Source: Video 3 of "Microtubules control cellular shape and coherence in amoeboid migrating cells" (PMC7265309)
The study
The authors film mouse dendritic cells, large amoeboid immune cells, moving through confined environments along chemokine gradients, and test what the microtubule cytoskeleton does in their migration and shape.

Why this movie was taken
To disturb microtubules in one part of a moving cell. Mature dendritic cells migrate flattened under a pad of agarose toward a soluble CCL19 source. They are stained with TAMRA, which shows the cell; it is not a microtubule marker. The signal is displayed inverted (dark = bright). Left panel: control, untreated cell. Right panel: cells in 10 µM photostatin-1 (PST-1), a photo-switchable drug that depolymerizes microtubules when switched on by light. In both panels a 405-nm laser illuminates a small region about every 40 s; red boxes mark it. Inverted spinning-disk microscope, one frame every 2 s, clock in min:s, from 00:00 to 04:58. The caption gives a 10 µm scale bar. Other cells are partly in view on the right.

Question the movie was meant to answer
Does local illumination change the shape or movement of the cell, with and without the drug, and if so where and when?

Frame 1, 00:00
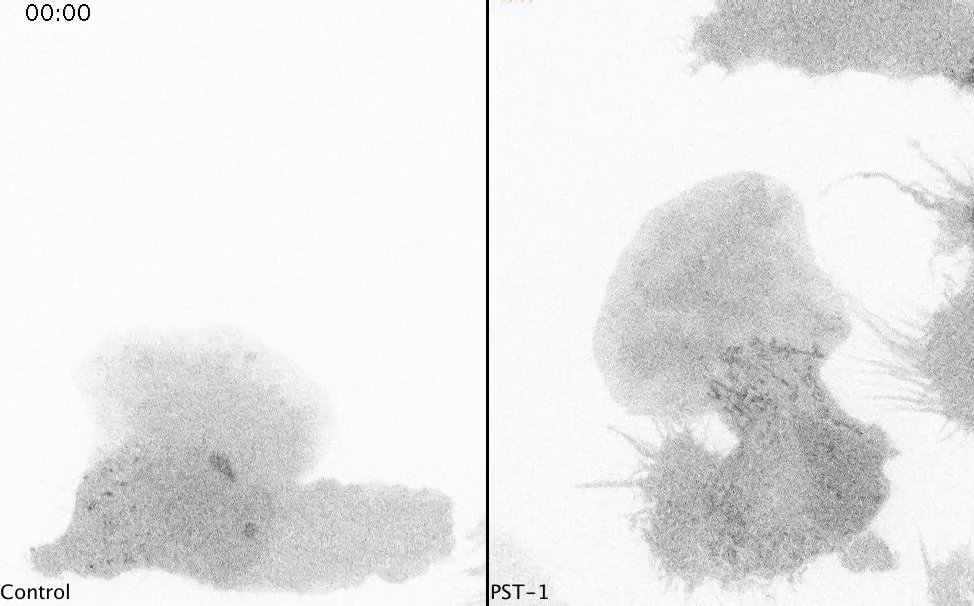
Mature dendritic cells crawl here as flattened amoeboid cells. CCL19, sensed through the receptor CCR7, biases actin polymerization toward the front, while actomyosin contraction pulls in the rear and unproductive protrusions. Microtubules radiate from a centrosome through the body and into some protrusions; in many cells, dendritic cells included, their depolymerization releases the RhoA activator GEF-H1 and raises myosin contractility (PMC12533555). The experiment probes this link locally: 405-nm light converts PST-1 to its tubulin-binding form, so microtubules should be lost mainly where the light falls. The untreated cell receives light alone, which tests for phototoxicity.

No illumination box is on either cell yet, so this is the baseline. The control cell spreads a thin, pale, smooth-edged lamella from a denser and presumably thicker body, with a second broad lobe to one side, so it may still hold competing protrusions. The PST-1 cell is already strongly polarized, its wide, smooth lamella joined by a narrower neck to a dense region with spiky edges resembling retraction fibres. That region may include an overlapping neighbour. The short, winding dark threads in the neck are probably dye-rich organelles, perhaps mitochondria, since many rhodamine dyes collect there (PMC9204777); TAMRA cannot identify them, and they are not a microtubule signal. The smooth lamellae are the likely fronts, but one frame cannot show direction of movement.

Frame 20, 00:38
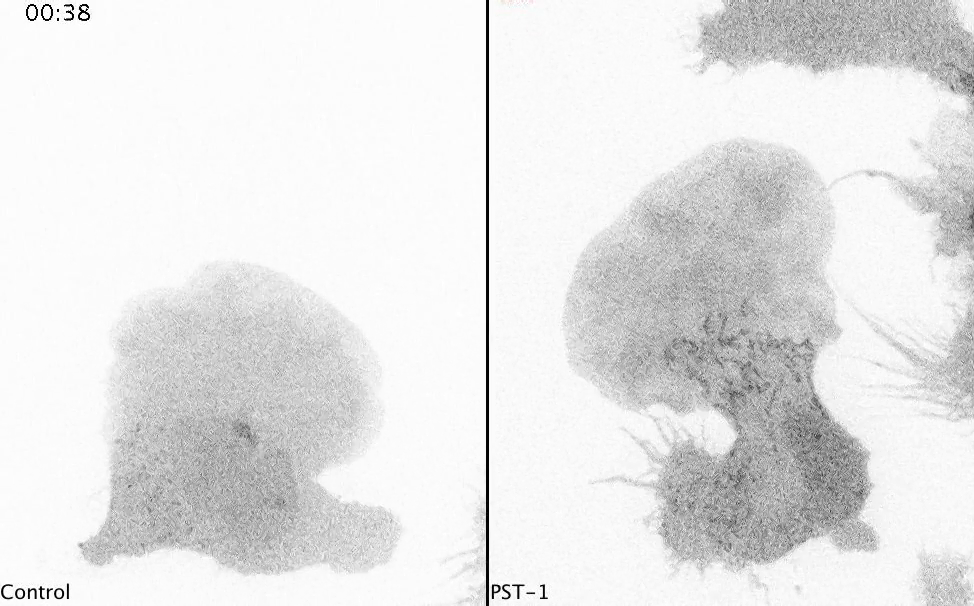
Both cells crawl under their own polarity before any illumination box appears on them, so nothing here can be credited to the light. The control cell resolves the competition between its two protrusions. Its upper lamella advances steadily and broadens while the side lobe shortens in step, and the opposite tail is drawn in. Actin polymerization probably drives the lamella while actomyosin pulls in the losing lobe. Dendritic cells are thought to use microtubules to coordinate such retraction, but this movie does not show them. The dense body and its dark inclusion follow the new front.

The PST-1 cell pushes its lamella in the same general direction, and the dense, spiky rear follows, which favours one continuous cell over an overlapping neighbour. Protrusion is uneven along its front: from about 00:14 a shallow dent forms in the side of the lamella, with a faint dense patch behind it, and by 00:38 it has partly smoothed out while that stretch of edge advances more slowly than its flanks. The front can therefore falter locally without light. The neck persists and the dark threads spread forward into the lamella's base, fitting organelles carried with the cell. Unactivated drug has not stopped protrusion or rear retraction, giving a working baseline for the pulses.

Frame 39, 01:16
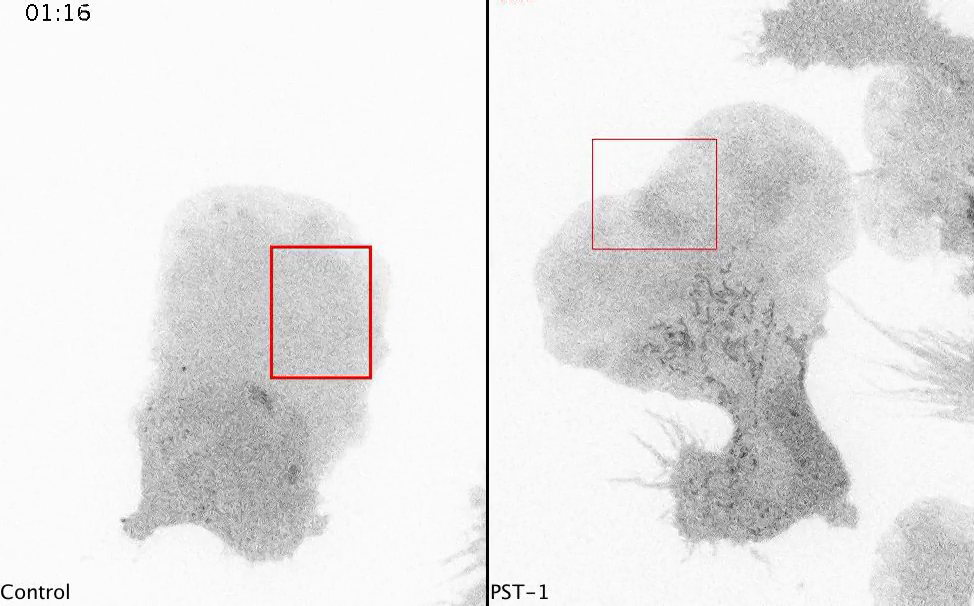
The PST-1 cell now falters where the light falls: the lit lamella edge stops advancing while the edge on either side keeps extending. The box appears at 00:40 over the stretch that had already dented and partly smoothed. From then the lit edge advances at less than half its preceding rate, and by about 01:00 it stands still. The shallow dent then deepens steadily into a notch that splits the front into two lobes. The notch forms because its flanks outgrow a nearly stationary edge, with little inward movement. Activated PST-1 probably depolymerizes microtubules there, and released GEF-H1 could raise RhoA-driven contractility and oppose actin protrusion, though neither is visible. The earlier dent and slower advance at the same place make a spontaneous split that would have developed anyway a real alternative. The faint dense patch behind the notch also predates the light, so it is not clear evidence of contraction. The rear still follows, and the dark threads spread farther into the lamella.

The control cell grows into its illuminated region and its front keeps advancing at an unchanged pace, so light alone does not stall this cell. Its side lobe, already losing, is almost completely withdrawn, leaving one dominant front.

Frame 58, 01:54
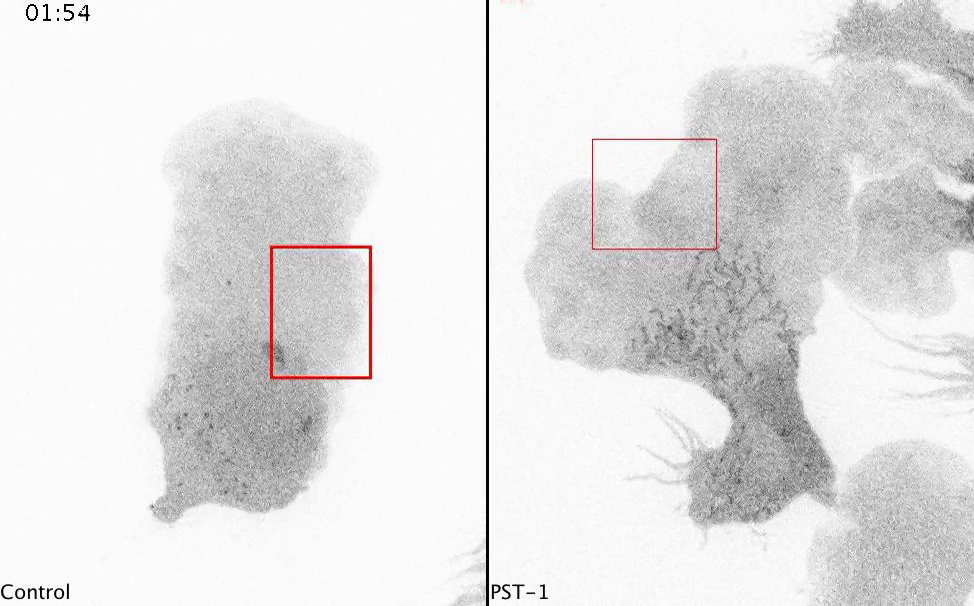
The PST-1 cell now maintains its local block: the illuminated edge stays behind as a cleft between two lobes while protrusion continues beyond it. The cleft sharpens and its tip moves slightly inward, but most of its added depth still comes from lobe growth. The lobes are unequal: the one farther from the light's centre extends steadily ahead, while the other swells slowly. This fits local microtubule loss with raised RhoA-myosin contractility behind the cleft, where a faint dense patch persists. Passive stalling between growing lobes also remains possible. The rear shortens only slightly, so front and back remain coupled. From about 01:20 the flank of the leading lobe, on the side away from the cleft, abuts a neighbouring cell that has spread toward it, which could also begin to steer it.

The control cell's front flares and keeps advancing at the same steady pace as before, and the body and its inclusion follow more slowly, elongating the cell. Its illuminated margin narrows modestly but forms no cleft. Because the front has moved past the box, this now tests light on a flank rather than a leading edge, making it an imperfect match.

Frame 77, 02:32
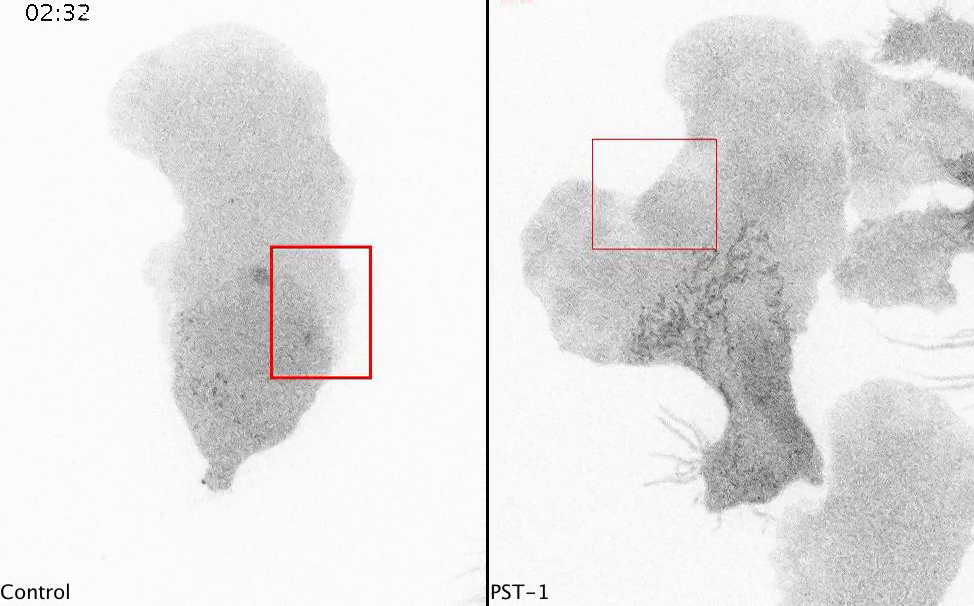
The PST-1 cell now channels its protrusion into one lobe. The leading lobe keeps advancing and flares over the gap beyond the light, while the other, still swelling slowly at 01:54, has almost stopped and its illuminated shoulder pulls back slightly. The cleft tip stays put, so the gap widens without a deep inward retraction. This fits a lasting local restraint from microtubule loss and RhoA-myosin activity, with the second lobe perhaps losing the competition for actin and membrane. The rear narrows and moves forward only slightly, so the cell elongates.

The control cell holds its steady pace, and its front bends away from the illuminated side, leaving a concavity on the unlit flank. A small thin lobe appears below that concavity from about 02:20. The illuminated flank narrows slightly as the dense body moves through it, and the tail tapers and follows. Light alone therefore neither stops migration nor carves a persistent cleft. The bend may be ordinary steering, but one cell cannot exclude a weak light effect.

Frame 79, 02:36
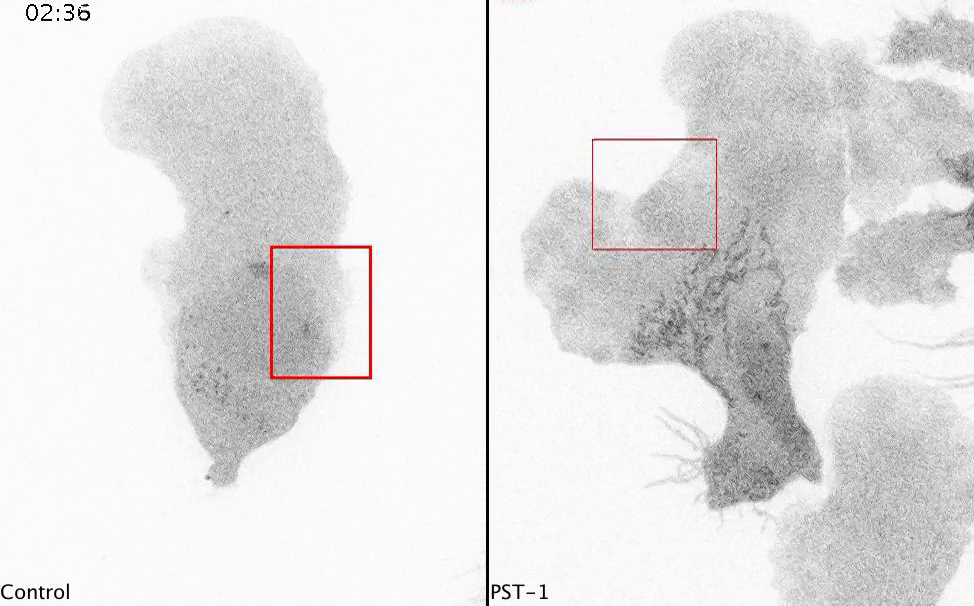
Both cells keep the behaviour they had already settled into, and four seconds adds only a small step. In the PST-1 cell, the leading lobe still creeps forward while the cleft tip and the second lobe stay essentially still. The local restraint is therefore holding without active inward retraction at this moment. That fits protrusion being suppressed near the light, probably through microtubule loss and RhoA-myosin activity, but it does not separate that from a passive stall. The rear edge draws in barely, and its retraction fibres remain, so the trailing body is probably still partly anchored.

The dark streaks at the border between the dense body and the lamella shift slightly forward and rearrange, which fits folds or organelles moving with the body; they are no readout of microtubules.

The control cell advances its front a little farther in the direction of its bend, and its inclusion and tail follow. Its front and rear thus remain coupled, with no cleft at the illuminated flank.

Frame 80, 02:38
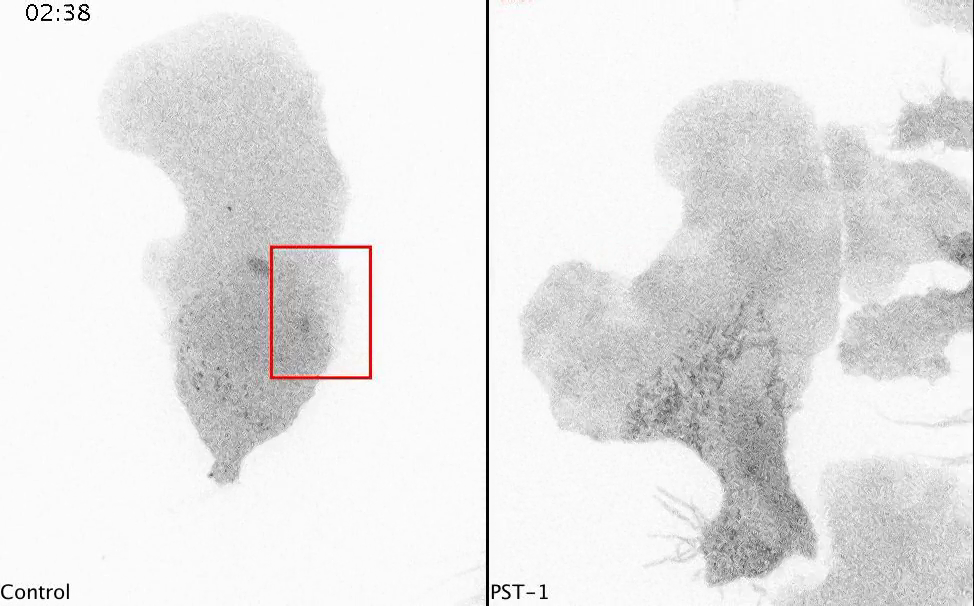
Neither cell changes course in these two seconds. The PST-1 cell and all its neighbours jump rearward together because the field was repositioned, so this is not retraction or a collective reversal. Relative to the rest of the cell, the leading lobe creeps forward by about its usual small step. The cleft tip, the stalled second lobe, the neck and the rear with its retraction fibres keep their arrangement, and the dark streaks at the base of the lamella travel with them.

The illumination box is now gone from the PST-1 cell, yet the cleft remains. Two seconds is too short to test recovery: photoswitched drug, microtubule regrowth and any raised RhoA-myosin activity would probably take longer to reverse. Whether the cleft refills is the thing to watch.

The control cell, still marked by its box, edges forward along its bend with its tail following, and still forms no cleft at the illuminated flank.

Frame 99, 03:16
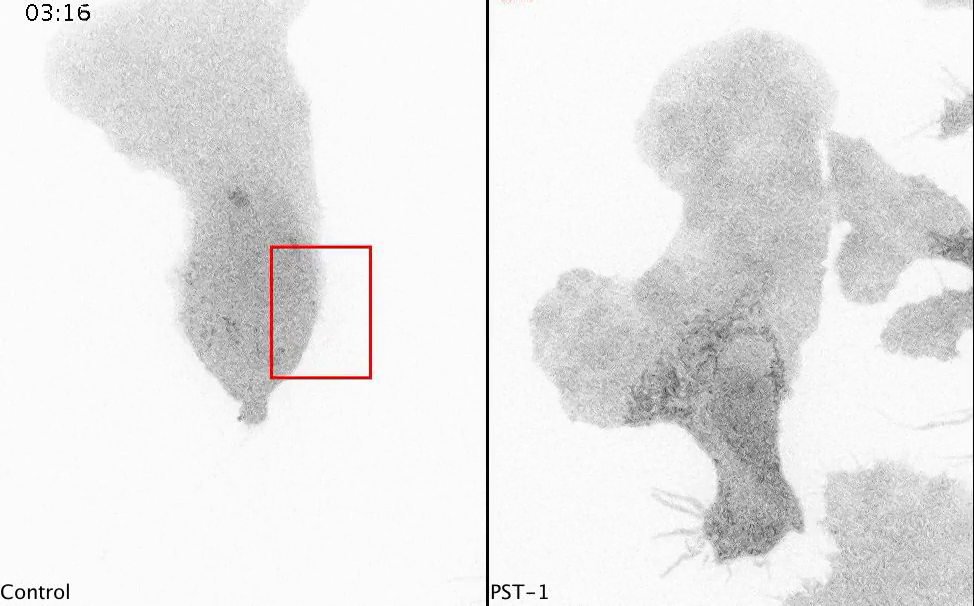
The PST-1 cell keeps its split front and commits further to the leading lobe, although no illumination box has marked it throughout this interval. That lobe advances steadily and broadens, while the cleft tip barely moves and the second lobe begins to shrink slightly. The cleft does not refill, so recovery in under 40 s is not evident. Drug may still be active, microtubules may not have regrown, or front competition alone may now hold the split. The rear draws forward about half as far as the front advances, so the cell lengthens. Dark streaks gather around a paler oval, possibly the nucleus. The touching neighbour withdraws, opening a gap.

The control cell withdraws the thin lobe that had appeared below its bend, down to a remnant, and its tail moves much farther forward. Its front leaves the field, so its speed cannot be judged. The illuminated flank moves inward as the tapering body passes, without a cleft; this fits rear retraction, with no clear light-induced block.

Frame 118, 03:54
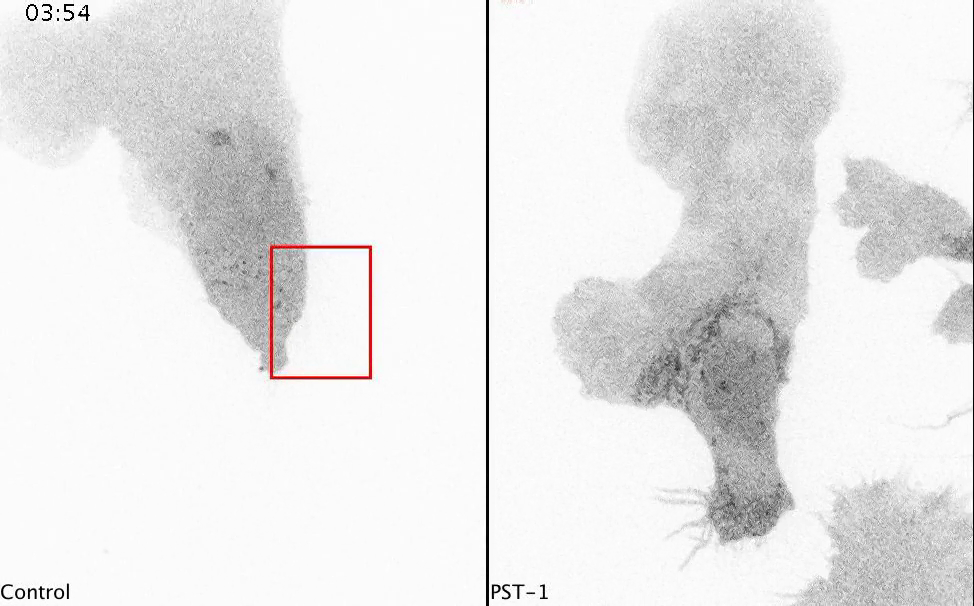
The PST-1 cell now resolves its split front by drawing in the losing lobe rather than refilling the cleft. The second lobe shortens gradually toward the body as the leading lobe advances out of view, with no box on the cell throughout. The cleft becomes shallower only from the losing side, since its base hardly moves. The stalk behind the leading lobe narrows as its far flank pulls inward. Such a slow, one-sided collapse fits actomyosin retracting an outcompeted protrusion while membrane and actin go to the winner. The asymmetry therefore outlasts the marked light, but this does not show that it has become independent of the drug: in solution, switched PST-1 reverts slowly in the dark, over hours, although light near 565 nm switches it back (PMC13673699). Drug still active or spreading, or microtubules not yet regrown, could also be restraining the lobe. The rear follows on persisting retraction fibres, and the dark streaks stay gathered around the pale oval.

The control cell keeps pulling its tail forward steadily, its inclusions moving slightly farther. From about 03:36 it spreads a rounded lobe and a thin fringe from the unlit flank, continuing the bend away from the light. The illuminated flank narrows with the tapering rear, without a cleft.

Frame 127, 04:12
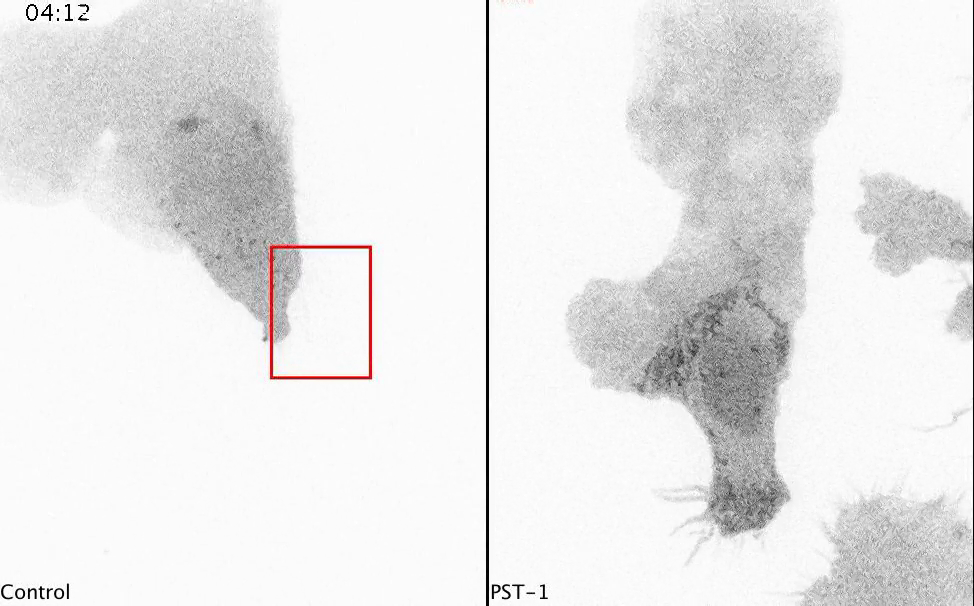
The control cell keeps steering away from the illuminated side and now shifts its bulk that way. The thin fringe on its unlit flank fills out into a broad, pale lobe, probably by actin polymerization, and the gap to the lobe ahead narrows. The larger inclusion moves more sideways toward these lobes than forward, so the body is turning into the new protrusion rather than only being towed. The tail advances steadily with a small knob at its tip, a sign that actomyosin retraction still works inside the lit region. This strengthens the reading that light alone does not stop the rear from following, though the turn could still include a weak light effect.

The PST-1 cell continues the same slow resolution with no box on it. The losing lobe shortens a little more, the cleft base stays put, and the leading lobe widens where it leaves view. The rear creeps forward with its retraction fibres still extended, so it probably remains partly anchored. The neighbouring cells withdraw slightly farther, leaving contact steering less likely now.

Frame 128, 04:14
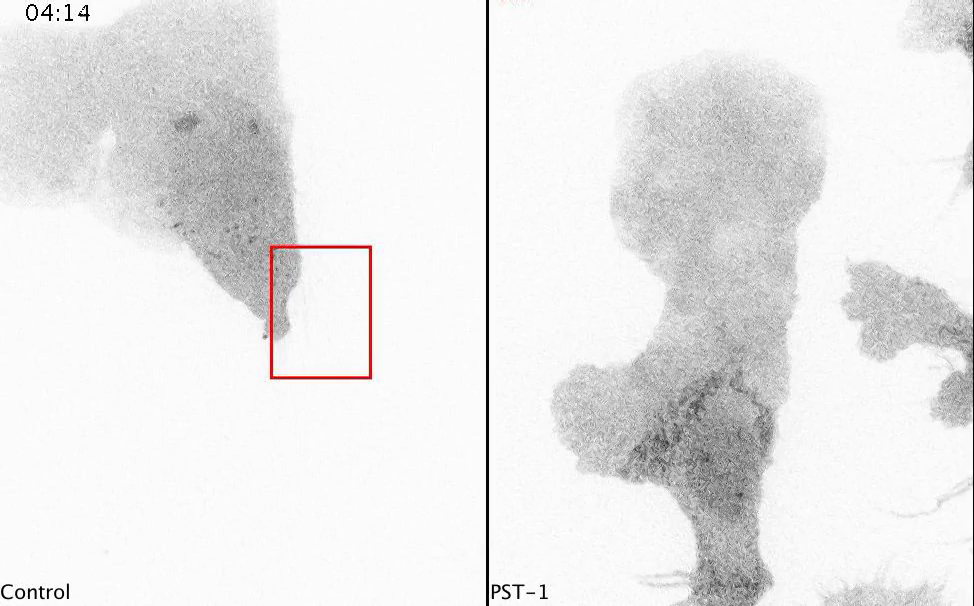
The PST-1 cell keeps its shape and polarity over these two seconds. The cell, its retraction fibres and its neighbours all shift rearward by the same amount, so the field was repositioned again and this is not retraction. Relative to the body, the losing lobe, the cleft base and the dark streaks around the pale oval stay put.

The repositioning brings the leading front back into view. The winning lobe ends in one broad, rounded, smooth-edged lamella, much wider than the stalk behind it and without a new cleft. The cell can therefore still build a coherent front, probably by branched actin polymerization, well ahead of the stalled site. This supports a restraint that stayed local: cell-wide microtubule loss would be expected to disturb protrusion more generally, though the dye cannot show microtubules.

The control cell shows no change beyond a tiny step; its tapered tail remains within the box and its new lobe persists.

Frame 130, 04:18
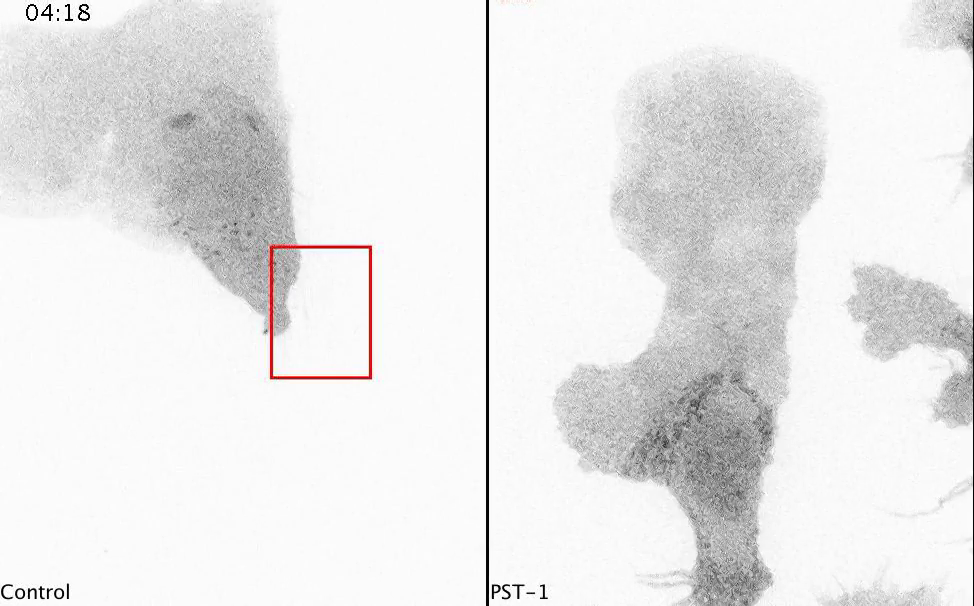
The control cell is closing the gap between its two unlit-side protrusions. The thin fringe from the body and the lobe ahead both spread a little, so the pale slit between them shrinks to a small remnant and their outer margin becomes nearly continuous. Actin polymerization along both edges is the likely driver, although the dye cannot show whether the sheets merge or merely abut or overlap. The larger inclusion drifts slightly toward this broadened lamella and the tail knob draws in a little, so the turn and rear retraction stay coupled. A gap that was still wide open at 04:02 has thus almost closed in about 15 s, unlike the persistent PST-1 cleft, but it lies on the unlit side and arose between converging lobes, so it is not a matched comparison.

The PST-1 cell barely changes: its broad front creeps forward and its losing lobe draws in slightly, while the cleft base stays put. Its front competition therefore continues to resolve without the cleft refilling.

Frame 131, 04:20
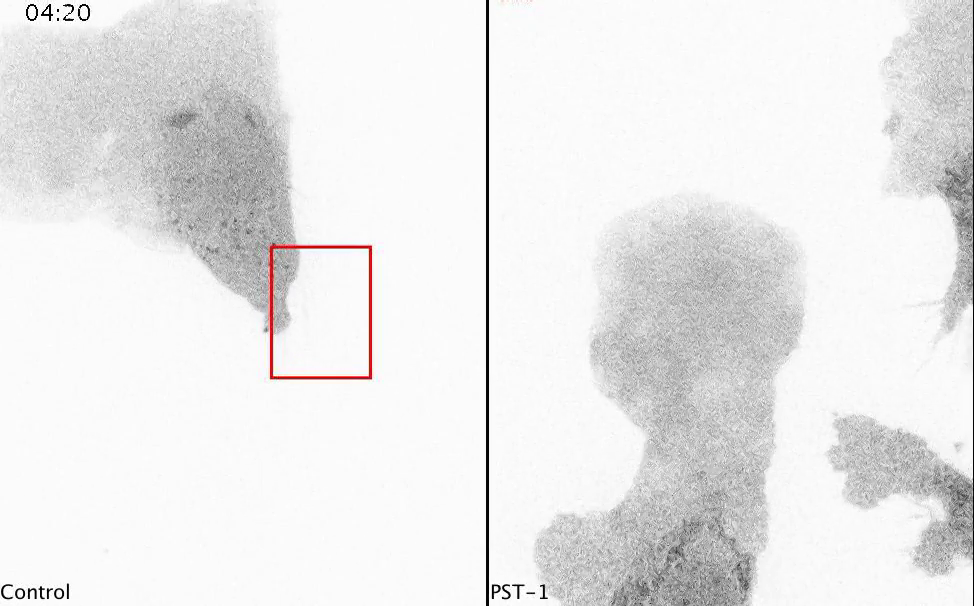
The PST-1 cell holds its polarity over these two seconds. The cell and its neighbours are displaced rearward together by nearly the same amount because the field was repositioned again, so this is not a collapse or reversal. Relative to the body, the cleft base, losing lobe and narrow stalk keep their arrangement, and the front remains one smooth, rounded lamella with no new split. The open space now visible ahead of it suggests no cell is blocking or guiding the front at present. The rear has left view, so its retraction cannot be judged.

More of a neighbour comes into view, with a pale lamella ahead of a dense, tapered rear trailing fibres. Its similar orientation fits a shared response to the CCL19 gradient, though one cell is weak evidence.

The control cell changes only minimally: the slit between its unlit-side protrusions fades a little more, and its tail stays in the box without a clear further step.

